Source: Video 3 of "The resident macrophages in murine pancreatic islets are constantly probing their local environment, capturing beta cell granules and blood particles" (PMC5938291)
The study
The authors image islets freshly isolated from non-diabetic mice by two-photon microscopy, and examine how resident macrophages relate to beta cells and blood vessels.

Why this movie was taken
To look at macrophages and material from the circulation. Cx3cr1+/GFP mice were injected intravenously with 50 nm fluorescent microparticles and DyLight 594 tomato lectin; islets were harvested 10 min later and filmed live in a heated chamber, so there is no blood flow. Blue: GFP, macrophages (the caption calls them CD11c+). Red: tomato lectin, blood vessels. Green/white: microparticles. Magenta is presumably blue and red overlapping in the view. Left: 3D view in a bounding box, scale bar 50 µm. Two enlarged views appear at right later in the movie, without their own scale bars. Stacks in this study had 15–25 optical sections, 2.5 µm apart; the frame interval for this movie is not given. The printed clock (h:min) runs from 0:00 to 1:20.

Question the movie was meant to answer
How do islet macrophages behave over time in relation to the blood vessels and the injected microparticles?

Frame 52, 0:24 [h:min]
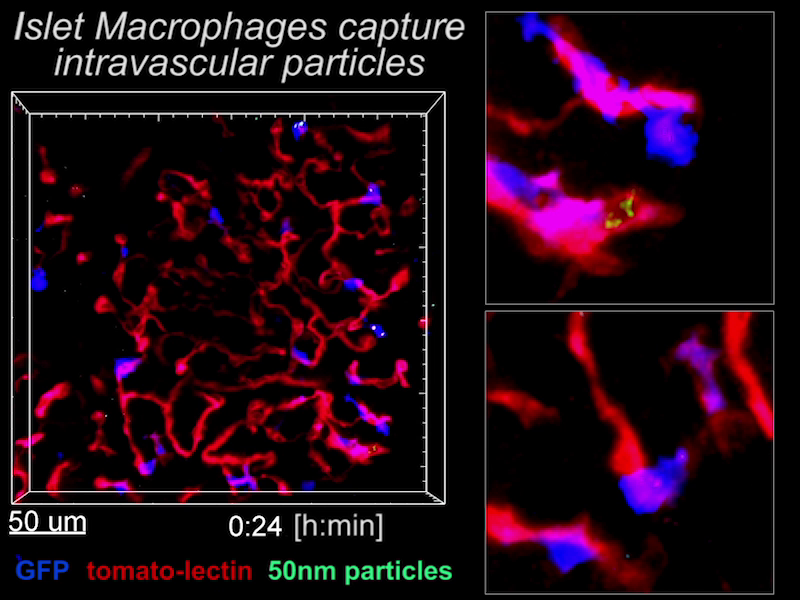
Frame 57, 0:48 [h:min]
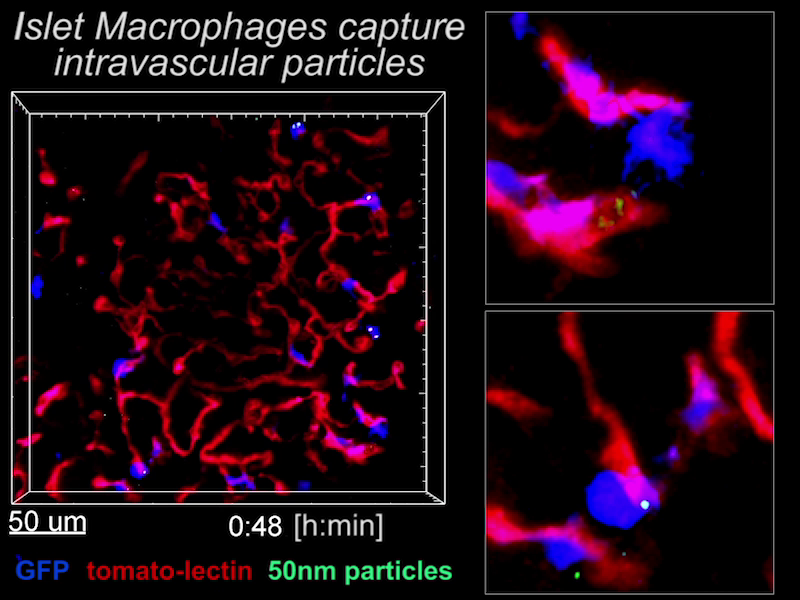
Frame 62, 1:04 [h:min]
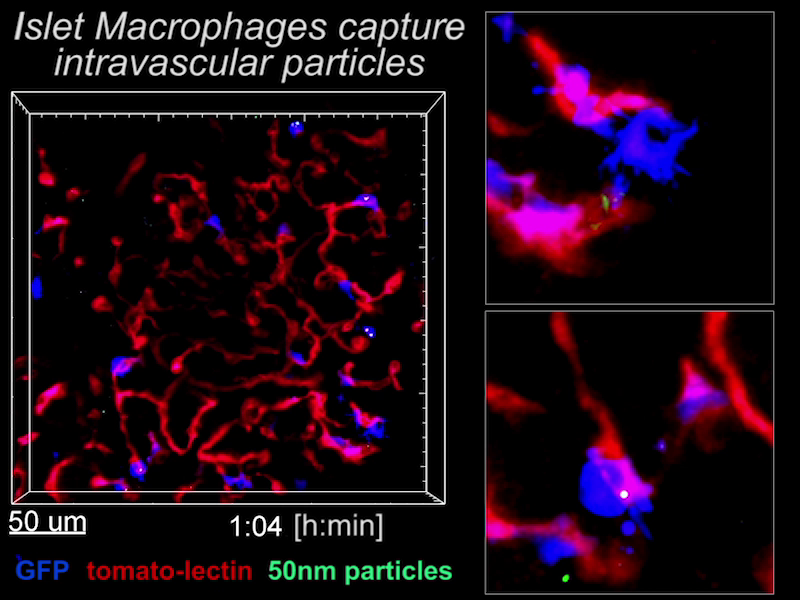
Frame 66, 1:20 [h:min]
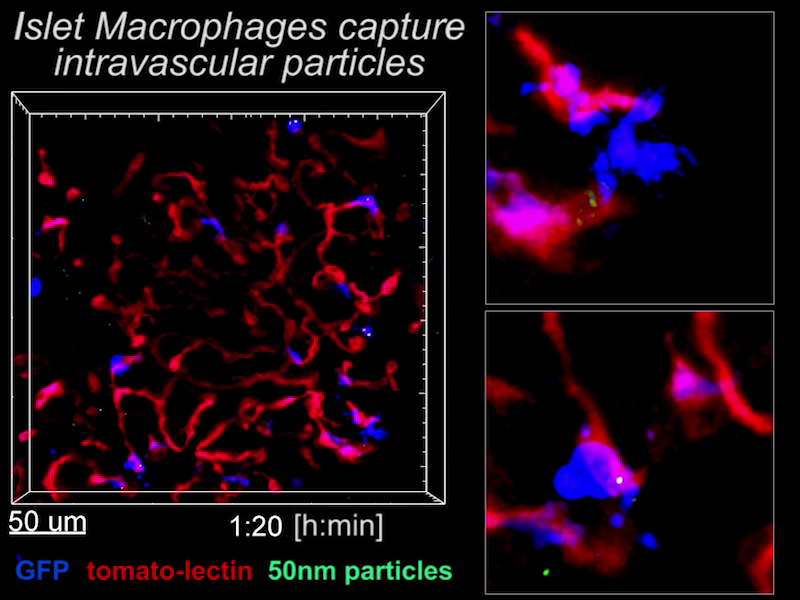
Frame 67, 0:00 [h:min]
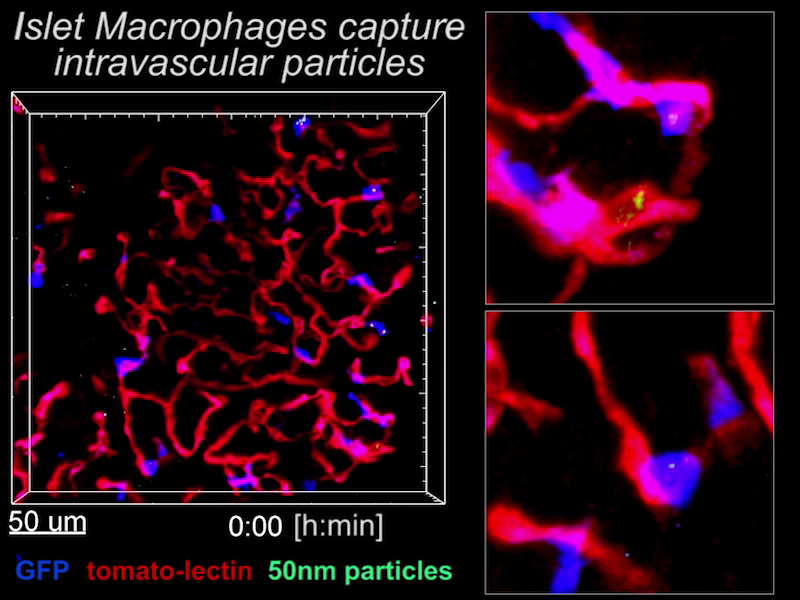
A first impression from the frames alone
A thin macrophage process reaches the particle-bearing vessel and becomes a lasting foot. Seen: a compact GFP body under one capillary tip spreads by 0:24 and turns spiky by 0:40. A broken thread reaches the particle margin by 0:56, thickens by 1:04 and is still there at 1:20. Free projected area grows about fivefold, then levels off as the foot is consolidated. Inference: a probe is stabilised where it touches bead-bearing or lectin-coated endothelium, so one cell comes to service two vessels. Pale GFP-particle overlaps come and go, so contact is supported and capture is not.

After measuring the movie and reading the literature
Islet macrophage arm reaches a bead-bearing capillary branch
In one isolated mouse islet, one macrophage spreads and puts out an arm that overlaps a bead-bearing capillary for about half an hour; the paper already shows this cell, and arms away from the beads last just as long.

The tests that would decide this finding mostly cannot be run: there are no z-stacks, no bead-free movie and no actin or integrin experiment. The tests that could be run went against the interpretation.

What is seen, in one cell of one islet: a macrophage beside a capillary spreads and remodels. The enlargements hold 22 time points, 4 minutes apart by comparison with Fig. 3a; later loops are replays. After registration to the bead-bearing vessel, nothing crosses the gap until 0:44. A thread appears at 0:48, its body-connected mask reaches the vessel in 7 of 9 frames from 0:52 to 1:24, and it widens from roughly 1.5-3 to 3-4 micrometres. Growth is 2.6-fold for the cell at or below the upper vessel; the 'fivefold' figure depends on baseline and on the cell emerging from under fading red signal. Growth levels off before the foot thickens.

Bead specificity failed its test. Long-lived arms occur in all three classes of this cell's surroundings: longest track 7 frames on the bead-bearing side, 10 and 6 on the bead-free upper vessel, and 9 for an arm touching no vessel. One caveat is that the 10-frame track may include a neighbouring cell. GFP touching the bead-free upper end is present in 12 of 12 frames from 0:40. The foot ranks higher at some thresholds (up to 11 frames) and lower at others (4), so a general contact effect remains untested. GFP-particle overlap occurs in 3 of 10 frames at the foot, and also in the cell body before contact. Capture by this arm is not established.

The 'two vessels' are doubtful. At 0:00 a dim segment joins them in projection, then fades 83% by 0:20 while the main vessels lose about 10%. So selective a loss is not simple bleaching. A second loop at the same edge fades at the same rate and the field shifts unevenly, so tissue leaving the stack is the likeliest cause. That cause is inferred.

The source paper prints this cell in Fig. 3a and states that filopodia enter vessels and capture particles. Figs 1, 2 and 4 and ESM Figs 1 and 2 add no time-lapse of vessel contact with beads. The nearest independent paper opened, on dermal perivascular macrophages, shows the same kind of behaviour with sections proving luminal entry.

Verdict: a real, single, ordinary event already in print. What remains is its duration, and the caution that arms without beads last as long and the vessels may be one loop.

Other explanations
1. Bead-specific stabilisation of the foot, 0.05-0.10. For: it lands beside the beads, thickens, and GFP/particle overlap occurs in 3 of 10 frames. Against: bead-free and vessel-free arms last as long; overlap also sat in the cell body before contact. Lectin cannot be the selecting cue, since all visible vessels carry it.
2. Stabilisation by any vessel contact, about 0.15. For: foot and upper arm both last. Against: one arm touching no vessel lasts 9 frames.
3. Imaging geometry: the islet edge tilts so parts of the cell enter the stack as capillary leaves it. About 0.35 as a contributor, 0.10 as main cause. For: uneven shifts, the linking segment and a second loop fade together, several left-view cells shrink or vanish and one grows. The islets sit loosely in a pocket (ESM Fig. 2). Against: finger-like remodelling between frames is not a rigid slide in z.
4. Foot and vessel overlap only in projection, about 0.3, compatible with the main reading of probing.
5. Capillary loss draws the macrophage into the gap, under 0.1 (novel case).

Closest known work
PMC5938291 (opened; source): same cell and frames, same extension to the particle-bearing vessel, and it goes further by claiming capture. Left as new here: the contact duration and thickness in one cell, the bead-free and vessel-free comparison arms, and the linking segment visible at 0:00. These qualify the published example; they are not a new phenomenon.
PMC4961461 (opened in passages): nearest independent paper. Sessile dermal perivascular macrophages push protrusions between endothelial cells and take up intravascular dextran, filmed for hours. Same kind of behaviour; differs in tissue, blood flow, and orthogonal sections that show luminal entry.
PMC10632159 (not opened; abstract): isolated islets lose their capillary network in culture; relevant only to the fading segment, timing not given in the abstract.

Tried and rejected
Angular-sector lifetimes: contaminated by the GFP cell in the lower vessel. First G&B mask: a constant component of about 1100 px is the frame line. First arm tracker: its vessel-touch label failed and marked every arm free; corrected in a check, where results shift with threshold and core size, so only the ranking between classes is used. The 10-frame upper track may include GFP of the neighbouring cell on that vessel (it starts left of this cell); the 6-frame track and the tip measurement do not depend on it. Whole-field phase correlation jumps in steps and static text may bias it. Registration is a smooth quadratic through jittery particle positions; chained shifts give a different size of vessel motion, so no claim is made that the gap narrows. Earlier statement that free spikes all turn over quickly: withdrawn, one lasts 9 frames. Two further literature searches found nothing closer in their listings; only open papers are covered.

